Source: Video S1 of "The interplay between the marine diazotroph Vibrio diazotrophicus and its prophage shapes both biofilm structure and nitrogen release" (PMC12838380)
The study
The authors study a prophage, Vdi_1, carried in the genome of V. diazotrophicus strain NS1. They compare the wild type with a mutant lacking the whole prophage region, in growth, biofilm and nutrient-release tests.

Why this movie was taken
It belongs to the tests of how the two strains respond to mitomycin C (MMC), an antimicrobial and known prophage inducer. According to the caption this is the wild type; a companion movie shows the prophage-free mutant. No strain name is printed in the frames. Cells regrown for 3 h in LB were placed on a 1% agarose patch containing MDV medium (low in usable nitrogen) and 0.0125 µg/mL MMC. One field, one panel, greyscale transmitted light with a 100x oil objective; no fluorescent marker; cells appear dark on a grey background. One image every 30 min for 5 h (printed clock 0 to 300 min, 11 frames). Scale bar 3 µm.

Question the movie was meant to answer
How do growth, division and shape of wild-type cells behave over 5 h in the presence of MMC?

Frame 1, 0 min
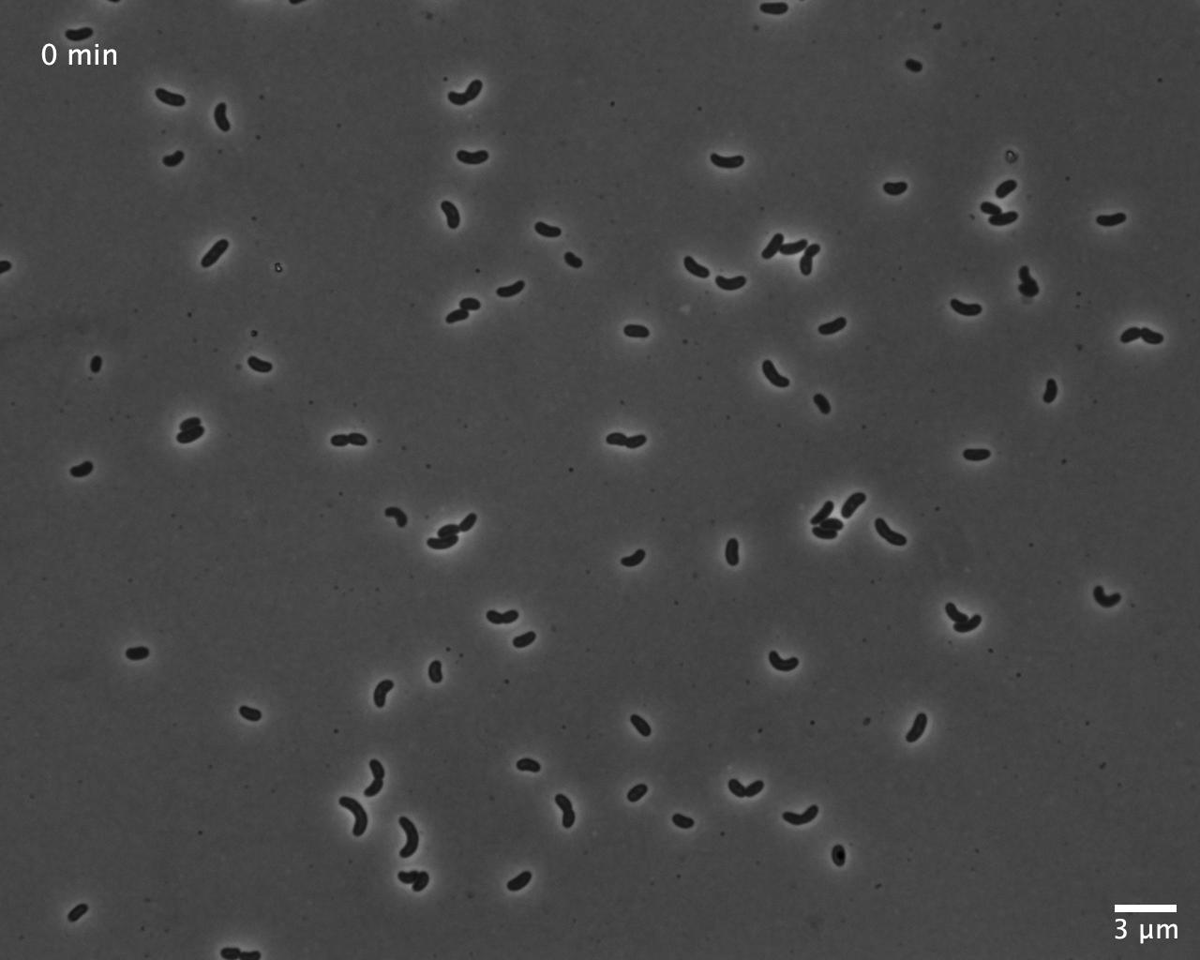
These are curved rod cells of *Vibrio diazotrophicus*, each normally elongating by inserting new wall and then dividing at mid-cell, where an FtsZ ring guides the inward growth of the septum. Their chromosome carries the prophage Vdi_1, presumably held silent by a phage repressor. Mitomycin C crosslinks DNA. In other bacteria, stalled replication then activates RecA, which triggers LexA cleavage and the SOS response: division is blocked while growth continues, so cells filament, and many prophage repressors are inactivated too, leading to phage production and lysis. The experiment asks which of these outcomes wild-type cells show at a low dose, on medium poor in usable nitrogen, which could itself limit growth.

At time zero the population looks like one recently taken from growth in LB, before any visible drug effect. Most cells are short, about 1–2 µm, and there are no filaments. Several are constricted at the middle or still joined end to end, so division was under way or just completed. The cells are uniformly dark in transmitted light, as expected for intact, dense cytoplasm; one carries an extra, very dark round spot that may be a particle lying on it. A couple of small empty outlines may be debris or cells that lysed earlier, which cannot be attributed to the drug.

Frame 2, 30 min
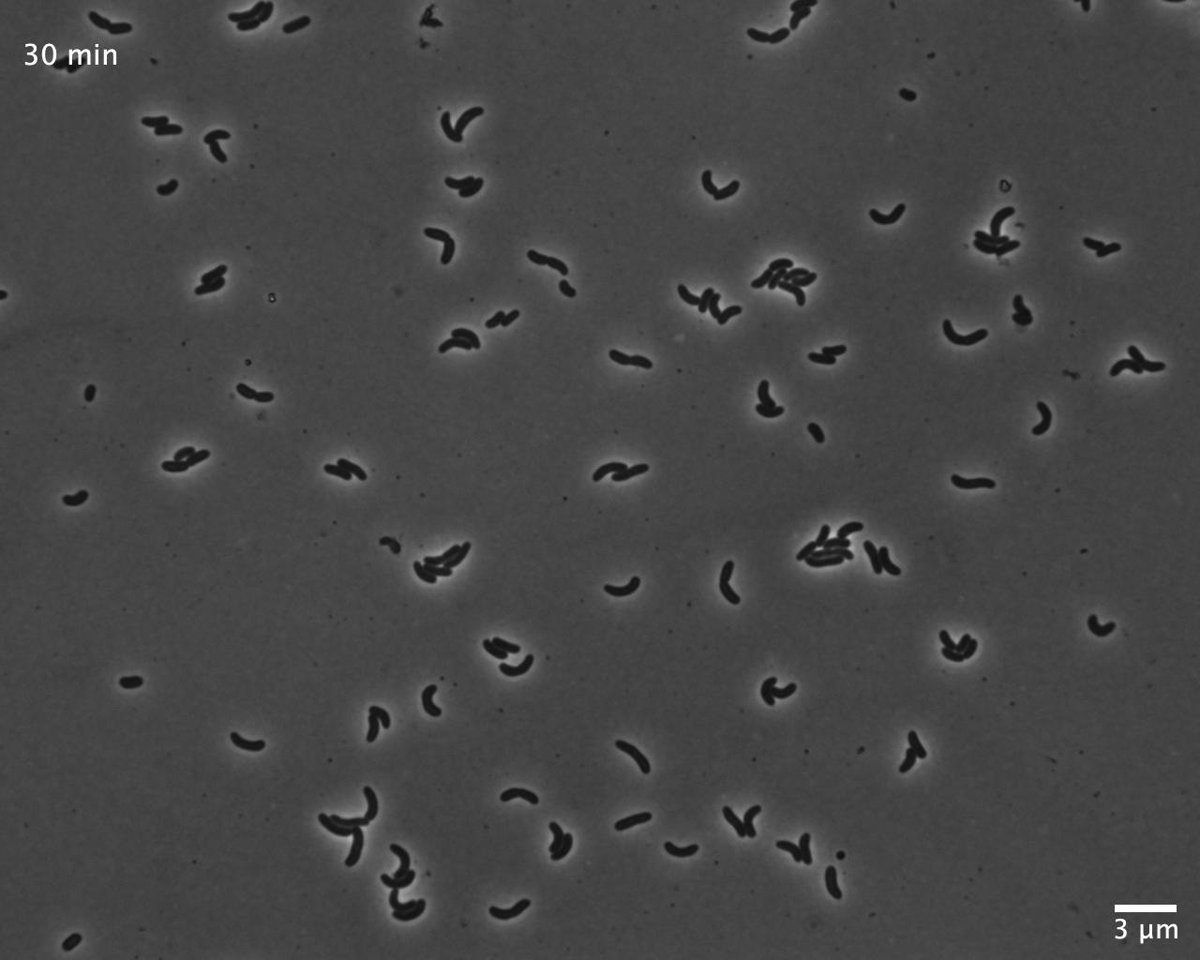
Most cells are growing fast and completing division, so mitomycin C has not yet imposed a general SOS-type block. Single rods have lengthened roughly one and a half times in 30 min, many from about 1.3–1.5 to over 2 µm. Others have become two daughters that slide alongside each other or stay joined at an angle, and the small clusters have gained cells. Probably ribosomes and nutrients carried over from LB sustain this growth despite poor nitrogen. Divisions already under way could also finish before DNA damage accumulates.

A few longer rods show no clear constriction, but their length fits normal cells before division. A minority of short cells, mostly isolated, barely grew; they may be lagging, starved or damaged before imaging.

No cell clearly lysed, so prophage induction is not visible, though early induction would be silent here. The cell that carried a very dark spot has lengthened into a uniformly dark rod with a similar round spot now lying beside it, so the spot was probably a particle rather than part of the cell. The empty outlines persist unchanged, consistent with old debris.

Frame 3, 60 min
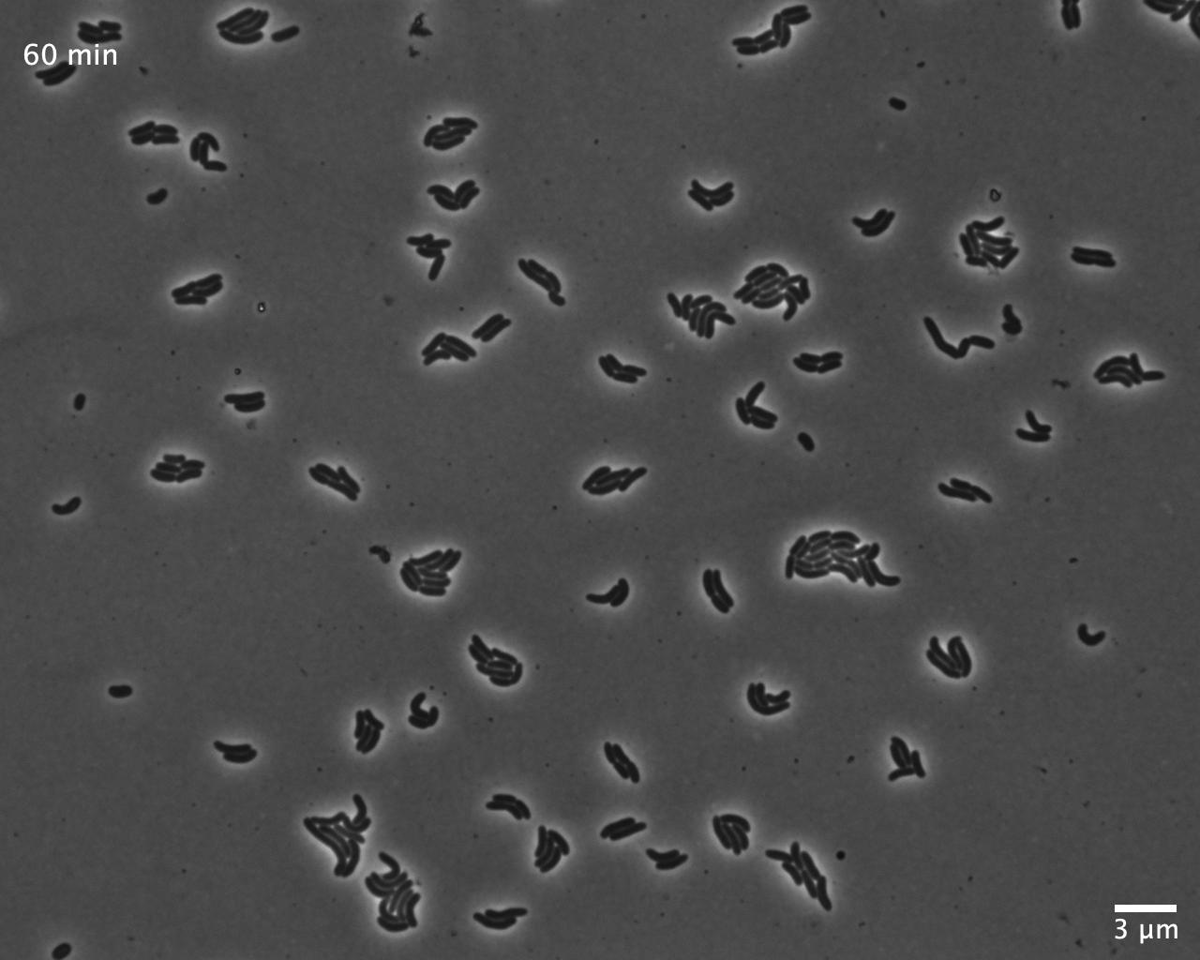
Most cells are still running full growth and division cycles, so by 60 min mitomycin C has imposed no general SOS-type division block. Many single rods have become two cells lying side by side, and many pairs are now groups of about four, so numbers have roughly doubled in 30 min. Some of these rods showed no clear constriction at 30 min, so completion of septa already under way is no longer a sufficient explanation. Damage is probably still low or being repaired, while LB reserves may keep sustaining growth.

Daughters remain about 1.5–2 µm long and pack in parallel. Growth against neighbours and the agarose, perhaps with some adhesion, would slide them together into microcolonies. A few cells look longer, including one in an open chain, but none is clearly a filament.

The same isolated short cells have barely grown for an hour, making arrest or dormancy likelier than a brief lag; the cause is unknown. No cell has visibly lysed, though this does not exclude early prophage induction.

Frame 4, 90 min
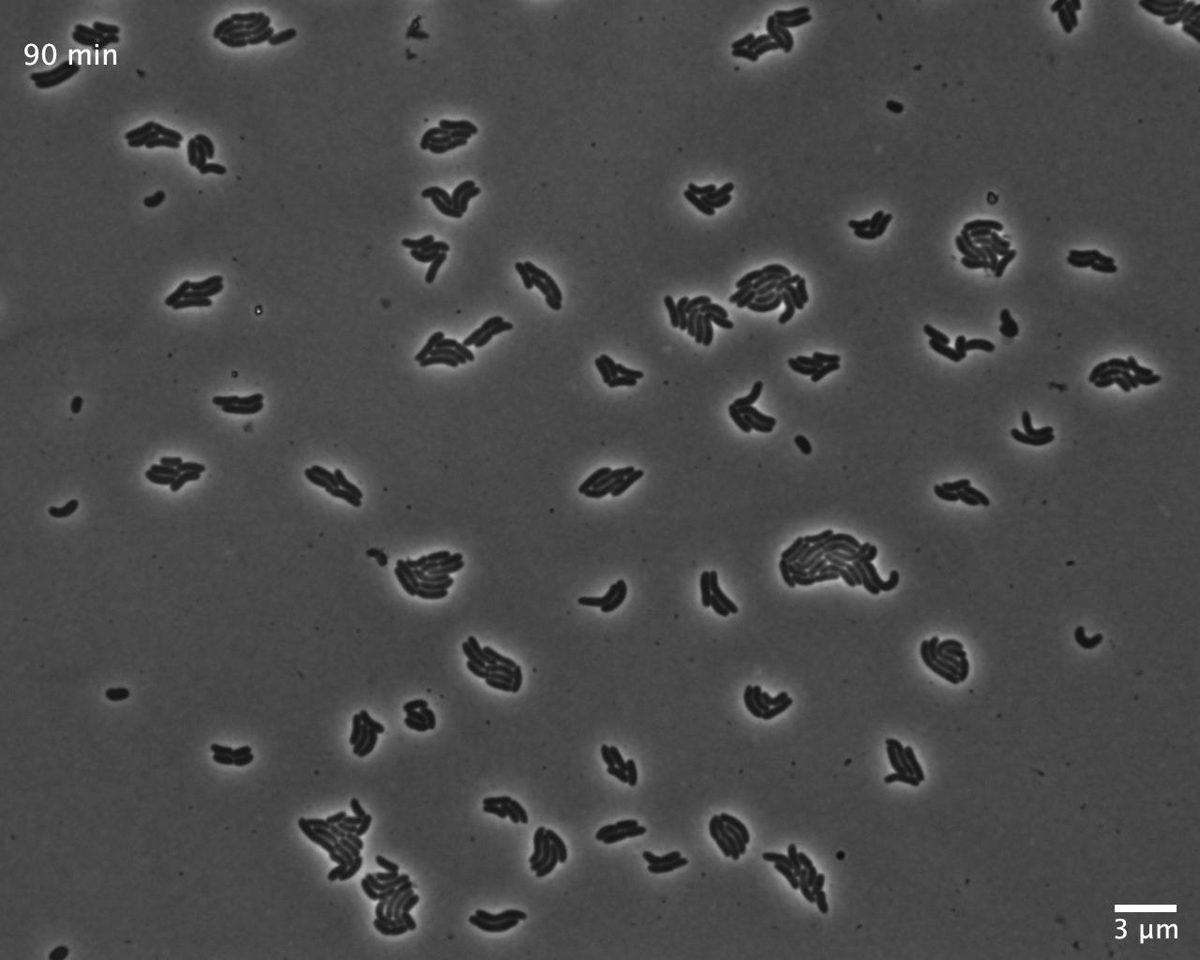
The cells appear to have slowed sharply. After gaining about two-thirds in area in the previous 30 min, the typical microcolony gains only about 16%, and many keep the same number of cells at nearly the same length. Division has not stopped as abruptly: a few pairs have become groups of about four shorter cells, and the open chain has broken up and folded. These cells are probably finishing septa while adding little new wall. Other groups, including a hooked one and a splayed one, have mainly slid into tighter parallel packing.

This is not the classic SOS pattern, in which elongation outlasts division and produces filaments. The cause is open. A pause while cells adapt from LB to the new medium, or while they repair mitomycin C damage, are both guesses. Exhaustion of LB reserves is less attractive, because the prophage-free mutant in the companion movie, given the same drug, still gains about 40% over this interval. Averaged over the last two intervals the wild type also gains about 40% per 30 min, so a frame taken somewhat late or early could exaggerate the dip.

No cell has clearly lysed, so prophage induction remains unseen. The isolated short cells stay arrested.

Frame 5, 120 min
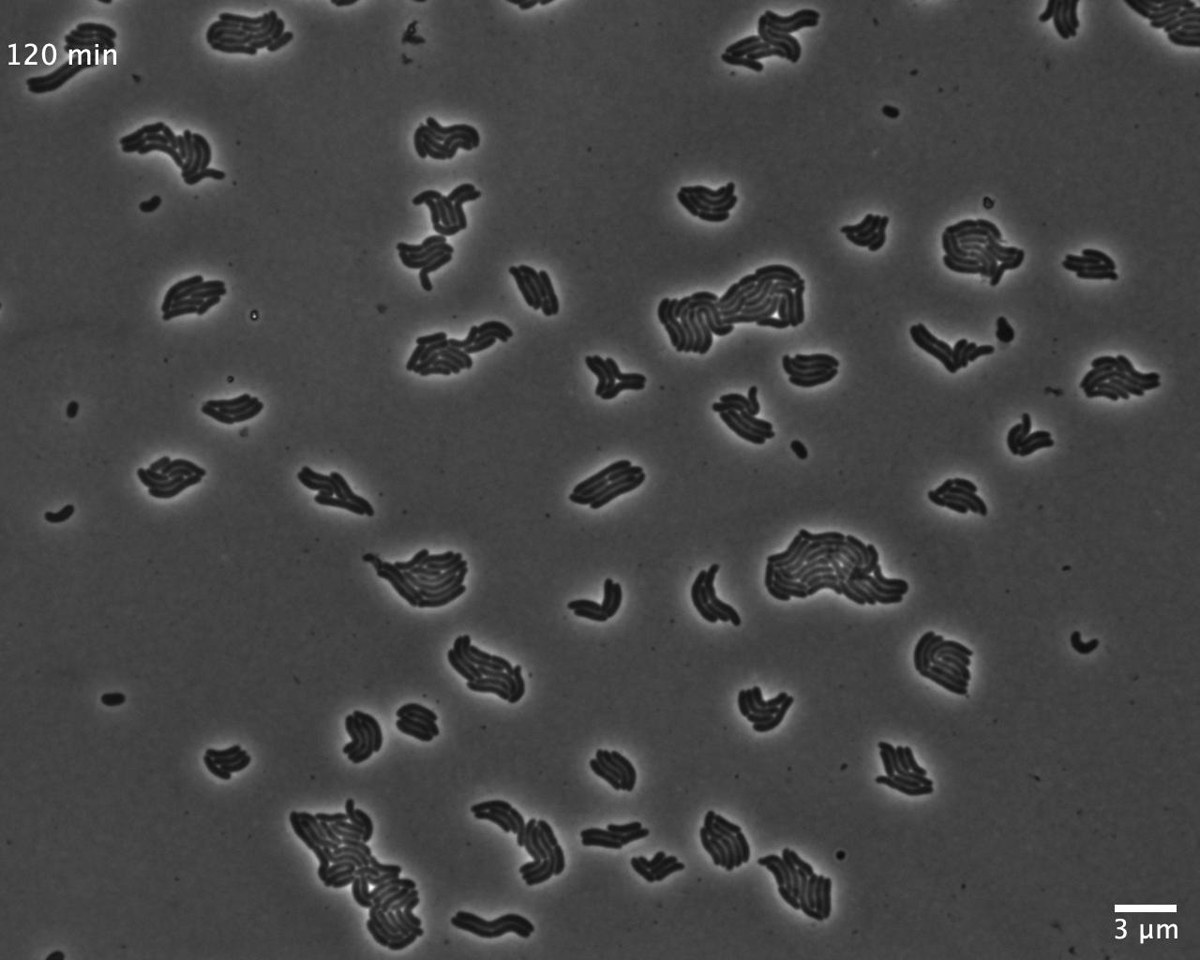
The cells are elongating fast again, and lengthening now outpaces division. The typical microcolony has gained about half its area in 30 min, as much as at the start. In several small groups about the same number of rods have become visibly longer; one compact group went from cells of roughly 1.8 µm to parallel rods of about 2.5–3 µm. In the larger colonies the rods are long and sinuous, probably bending as they push against their neighbours. Some division continues, as in a trio that now looks like four cells.

The apparent 90-min dip was therefore transient, and reserves were not yet spent. Longer cells fit the onset of an SOS division delay, in which an inhibitor such as SulA (known from *E. coli*) blocks FtsZ. They could equally be rods about to divide, since few exceed twice newborn length.

Expanding neighbouring colonies have merged, trapping small empty gaps. Cells inside look paler, probably from phase contrast in dense packing, and none has clearly lysed. The isolated short cells remain arrested.

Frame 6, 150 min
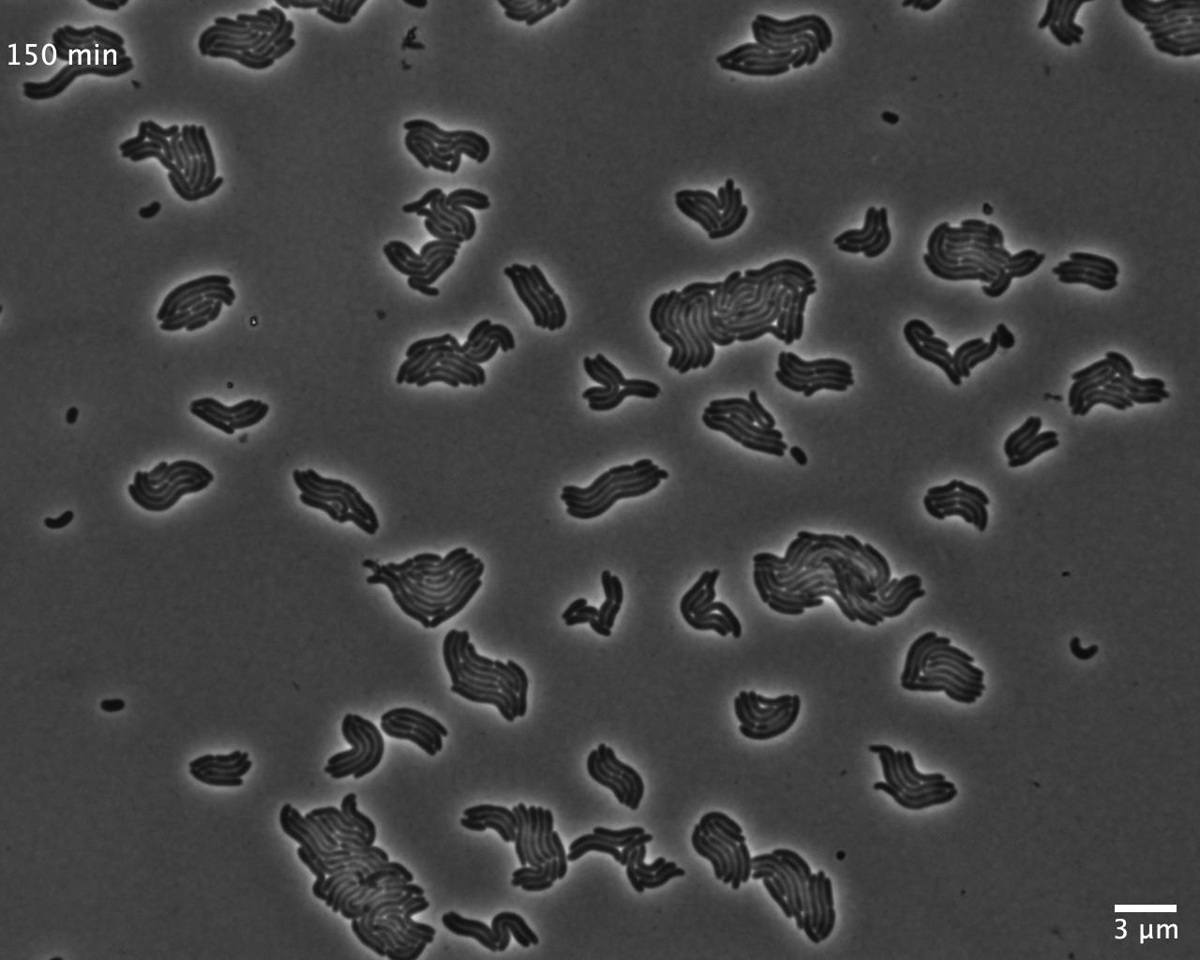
The cells are now clearly outgrowing their division. The typical microcolony gains about 55% in area in 30 min, as fast as in the first interval, while many rods simply get longer. In one small V-shaped group the outer rod went from about 2.6 to 4.4 µm with no visible break along it, and in a parallel bundle the outlines reach nearly 5 µm, three or more newborn lengths. Faint septa between cells lying end to end could be missed. A division delay with growth continuing is therefore the best reading. Slow growth on poor medium would not explain it: fast-growing *E. coli* are larger than slow-growing ones (PMC3723540), and prophage-free mutant cells, given the same drug, remain short rods at this time. Mild SOS inhibition of FtsZ after mitomycin C damage is plausible. Division is not fully blocked, since a few groups, including an L-shaped one, have gained short cells.

Rods pushing against neighbours and agarose bend, and one free chain has buckled. No cell has clearly lysed, so any prophage induction remains unseen. The isolated short cells stay arrested, even where growing colonies now reach them.

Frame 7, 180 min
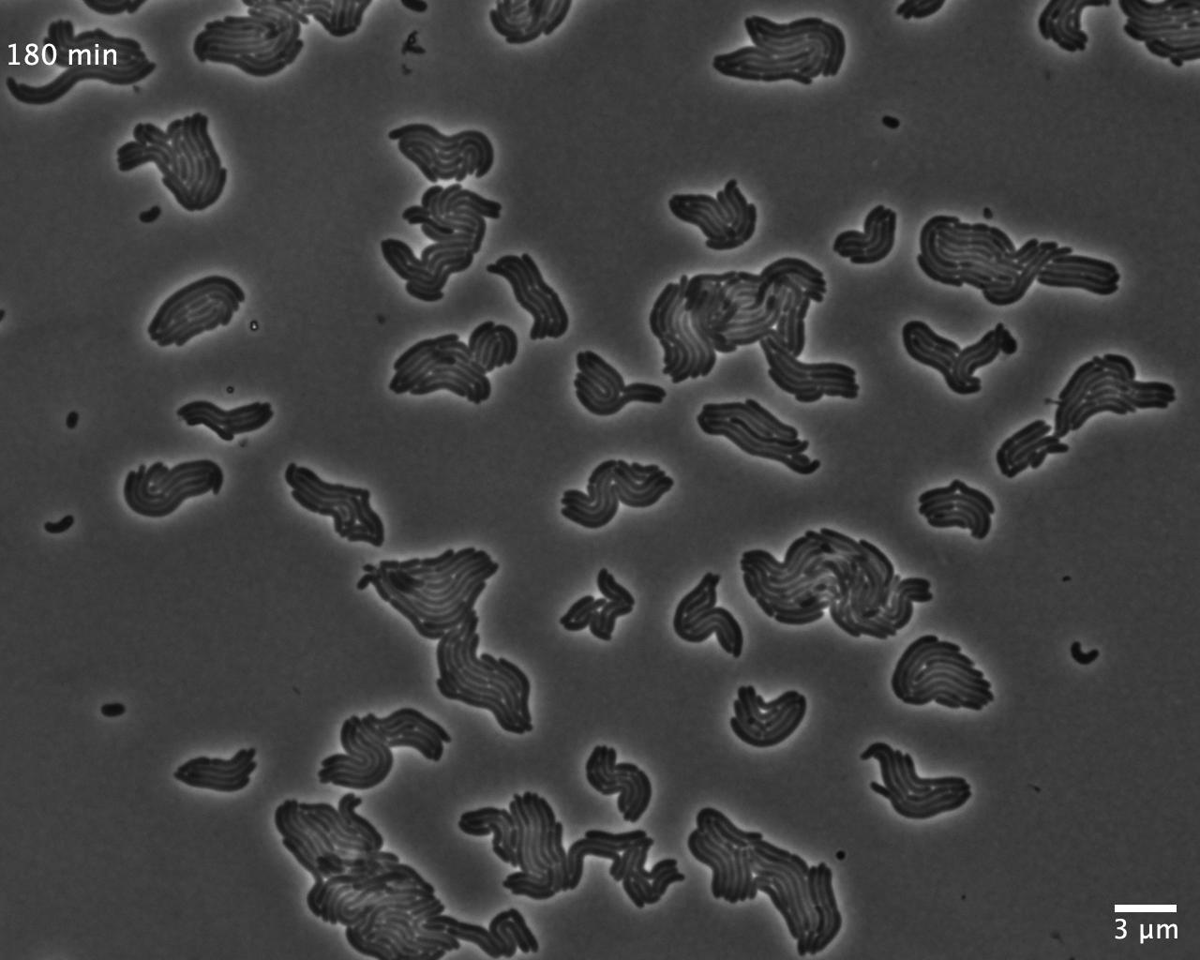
The cells keep elongating with little visible division, so the division delay continues, although growth has begun to ease: the typical isolated microcolony gains roughly a third in area, after more than half before. One outer rod in the small bent group now measures about 5 µm without an obvious constriction, and 4 µm outlines are common. Division is uneven rather than absent, because the edge of one bundle is now split into short cells while its other rods stay long. Mild SOS inhibition of FtsZ after mitomycin C damage fits, though chains with unseen septa would look similar. In the companion movie, prophage-free cells under the same drug are still only about 2 µm long, so Vdi_1 could also contribute, for example through a phage division inhibitor like lambda's Kil, which blocks FtsZ rings in *E. coli* (PMC3961180); that is a guess.

The rods bear the mechanical cost of this growth. A nearly straight bundle has buckled into an S, and others have bent into hooks, as expected when lengthening cells stay stuck together and agarose resists their sliding. Neighbouring colonies have joined, and in the largest ones dark rods now cross paler ones, suggesting that crowding is starting to push cells into a second layer.

The paler interior cells keep their outlines and none clearly lyses. Most isolated short cells remain arrested; one appears to have been engulfed by a growing colony.

